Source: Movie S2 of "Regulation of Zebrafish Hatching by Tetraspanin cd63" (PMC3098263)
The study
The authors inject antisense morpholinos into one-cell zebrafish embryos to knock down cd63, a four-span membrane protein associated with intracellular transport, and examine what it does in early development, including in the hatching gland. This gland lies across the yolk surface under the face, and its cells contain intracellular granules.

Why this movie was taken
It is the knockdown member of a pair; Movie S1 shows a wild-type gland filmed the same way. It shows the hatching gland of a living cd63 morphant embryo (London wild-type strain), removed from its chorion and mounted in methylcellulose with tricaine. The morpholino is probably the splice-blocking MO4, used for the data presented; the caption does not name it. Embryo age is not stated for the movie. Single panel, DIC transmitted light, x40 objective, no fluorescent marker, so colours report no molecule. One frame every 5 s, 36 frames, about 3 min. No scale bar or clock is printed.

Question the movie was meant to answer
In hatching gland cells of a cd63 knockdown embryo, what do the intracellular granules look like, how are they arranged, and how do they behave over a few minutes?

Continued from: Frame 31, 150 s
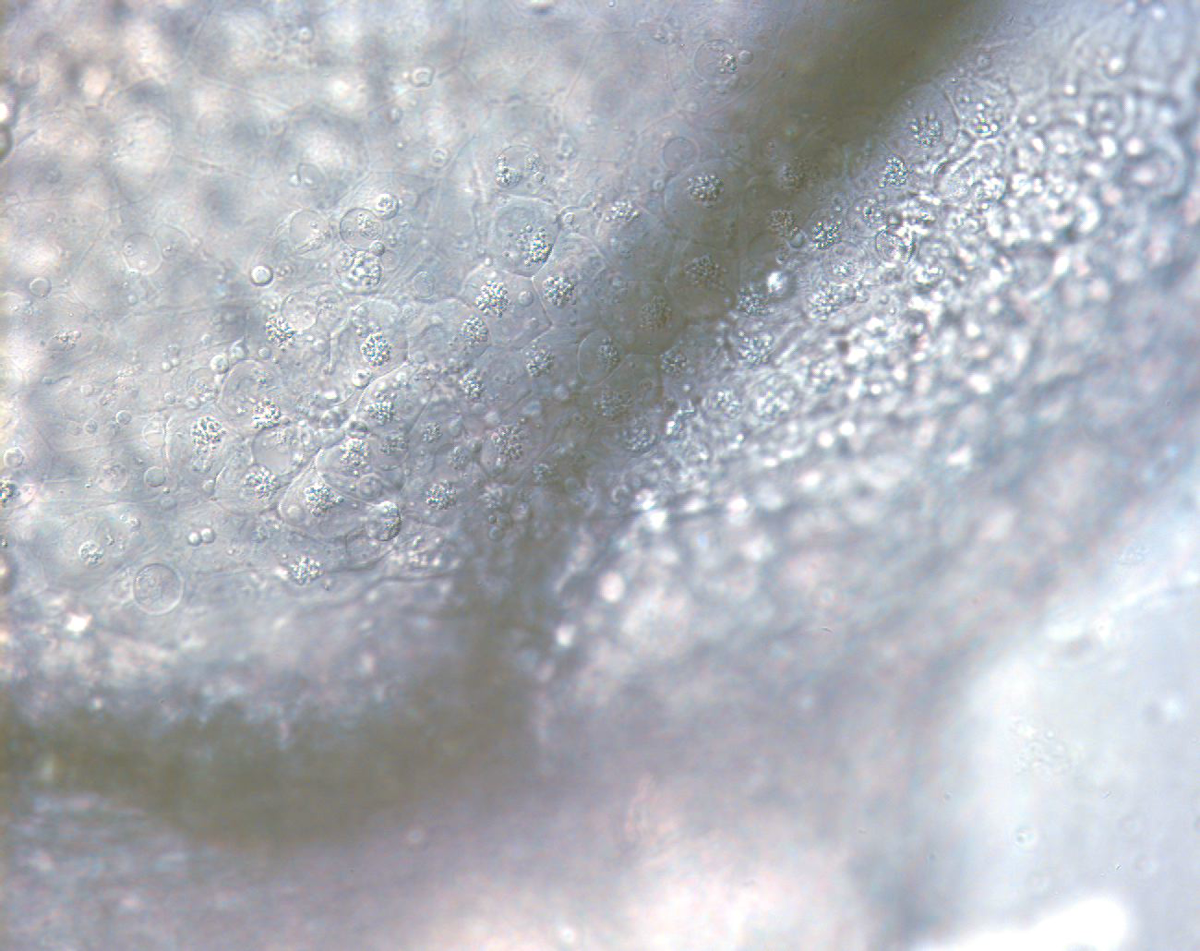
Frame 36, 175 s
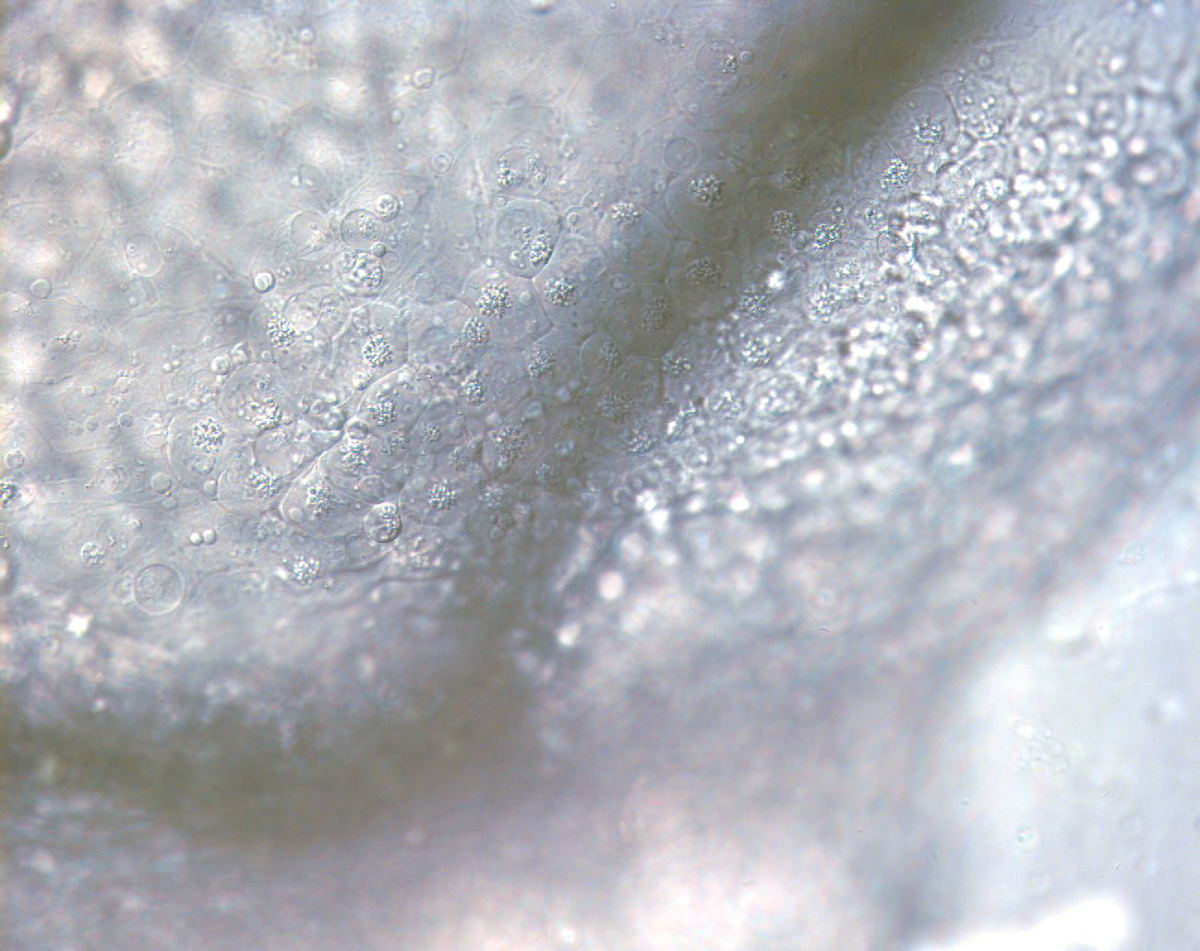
The morphant gland cells end the recording still loaded, with their granules in compact clusters that have been reshuffled inside. Through 175 s, the rosettes that can be followed keep their places beside the same borders and round profiles, apart from a small shift shared with the surrounding tissue. None visibly empties, disperses or merges. In one large, rounded outline, several granules shift about between the main cluster and the nucleus-like disc without crossing the cell, so confinement is not absolute even though long-range movement is absent.

Rosettes and polygonal borders continue in focus across the shaded band, so the shading more likely comes from a structure at another depth, with the gland sheet unbroken across it.

Granules therefore form, remain locally clustered and jostle within their clusters in these morphant cells for about three minutes. The wild-type gland filmed the same way also clusters its granules, but they are larger and show almost no relative movement. Reduced Cd63 may therefore leave granules smaller or less firmly held, perhaps through altered membrane trafficking or tethering, although one embryo of each and an unstated age cannot establish the cause.

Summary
Hatching gland cells make proteases, package them in large granules and, in zebrafish generally, hold them until release softens the chorion. In this cd63 morphant, the cells are already loaded at 0 s: fine granules form compact, rosette-like clusters, many occupying only part of a polygonal or rounded outline. At 50 and 100 s the rosettes keep their places beside the same borders and round profiles, and through 125 and 175 s none that can be followed visibly scatters, merges or empties. Inside the rosettes, however, granules jostle and change places throughout the recording, at a steady pace, while spheres and nucleus-like discs in the same sheet stay nearly unchanged. A slow one-way drift moves the whole tissue, and a slowly tilting focal plane sharpens the region around the shaded band as the main sheet softens.

The cells are therefore storing granules that are confined but mobile, with no visible bulk secretion or long-range transport over about three minutes. Flexible tethers, a confining compartment or crowded cytoplasm could hold the clusters; the movie does not distinguish these. The cells may be waiting for a stimulus or unable to respond to one.

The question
The movie answers the descriptive question. Granules in the morphant cells are small, refractile and separately resolved; they gather in compact rosettes, often off-centre, leaving much of the apparent cell area granule-poor. Over 10 s the pattern inside a rosette keeps a correlation of about 0.88 with itself, against 0.97 for other structures in the same sheet, and shifts between neighbouring granules are mostly a fraction of a granule spacing in 15 s. The wild-type gland filmed the same way also has rosettes, so clustering is not the phenotype. Its granules are about one and a half to two times larger, its rosettes are wider, and they barely rearrange (0.98 over 10 s). Finer granules and greater local mobility are thus the visible differences. Focus drift adds to the changing pattern, and single-granule exocytosis could be missed. Whether reduced Cd63 causes these differences is not answered by one embryo of each with no stated age; it needs stage-matched replicates, control morphants and preferably rescue.

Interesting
1. Morphant granules jostle inside rosettes that stay put (0–175 s), whereas wild-type granules hardly move. Smaller granules may diffuse more easily, or tethering may be weaker; in insulin-secreting cells, for example, a granule link to cortical actin restrains motility [PMC2944849]. Confidence is high for the jostling, moderate for the difference from wild type and low for the mechanism. Tracking labelled granules in fixed focus, with actin and microtubule drugs, in staged wild-type, morphant and rescued embryos would test it.

2. Rosettes lie towards different sides of neighbouring outlines (0–175 s), in at least one cell beside a probable nucleus, and some cells hold loose granules that wander a granule spacing or more without crossing the cell. Each cell may position its store around its nucleus or microtubule-organising centre. Confidence is moderate for the off-centre placement but low for the mechanism, since some borders may be epidermal. Membrane, nuclear and centrosome markers, then nocodazole, would test it.

3. Smooth spheres lie among the granule-bearing cells, and some move. One pair comes together between 0 and about 75 s and then swivels side by side, while a granule-containing body becomes rounder by 175 s. They could be vacuoles, lipid droplets, blebs or fragments of dying cells, including morpholino toxicity. Confidence is high that the pair moves but low about identity, and focus may contribute to the rounding. Lipid dye, a membrane reporter and cell-death staining in morphants, controls and cd63 mutants would help.

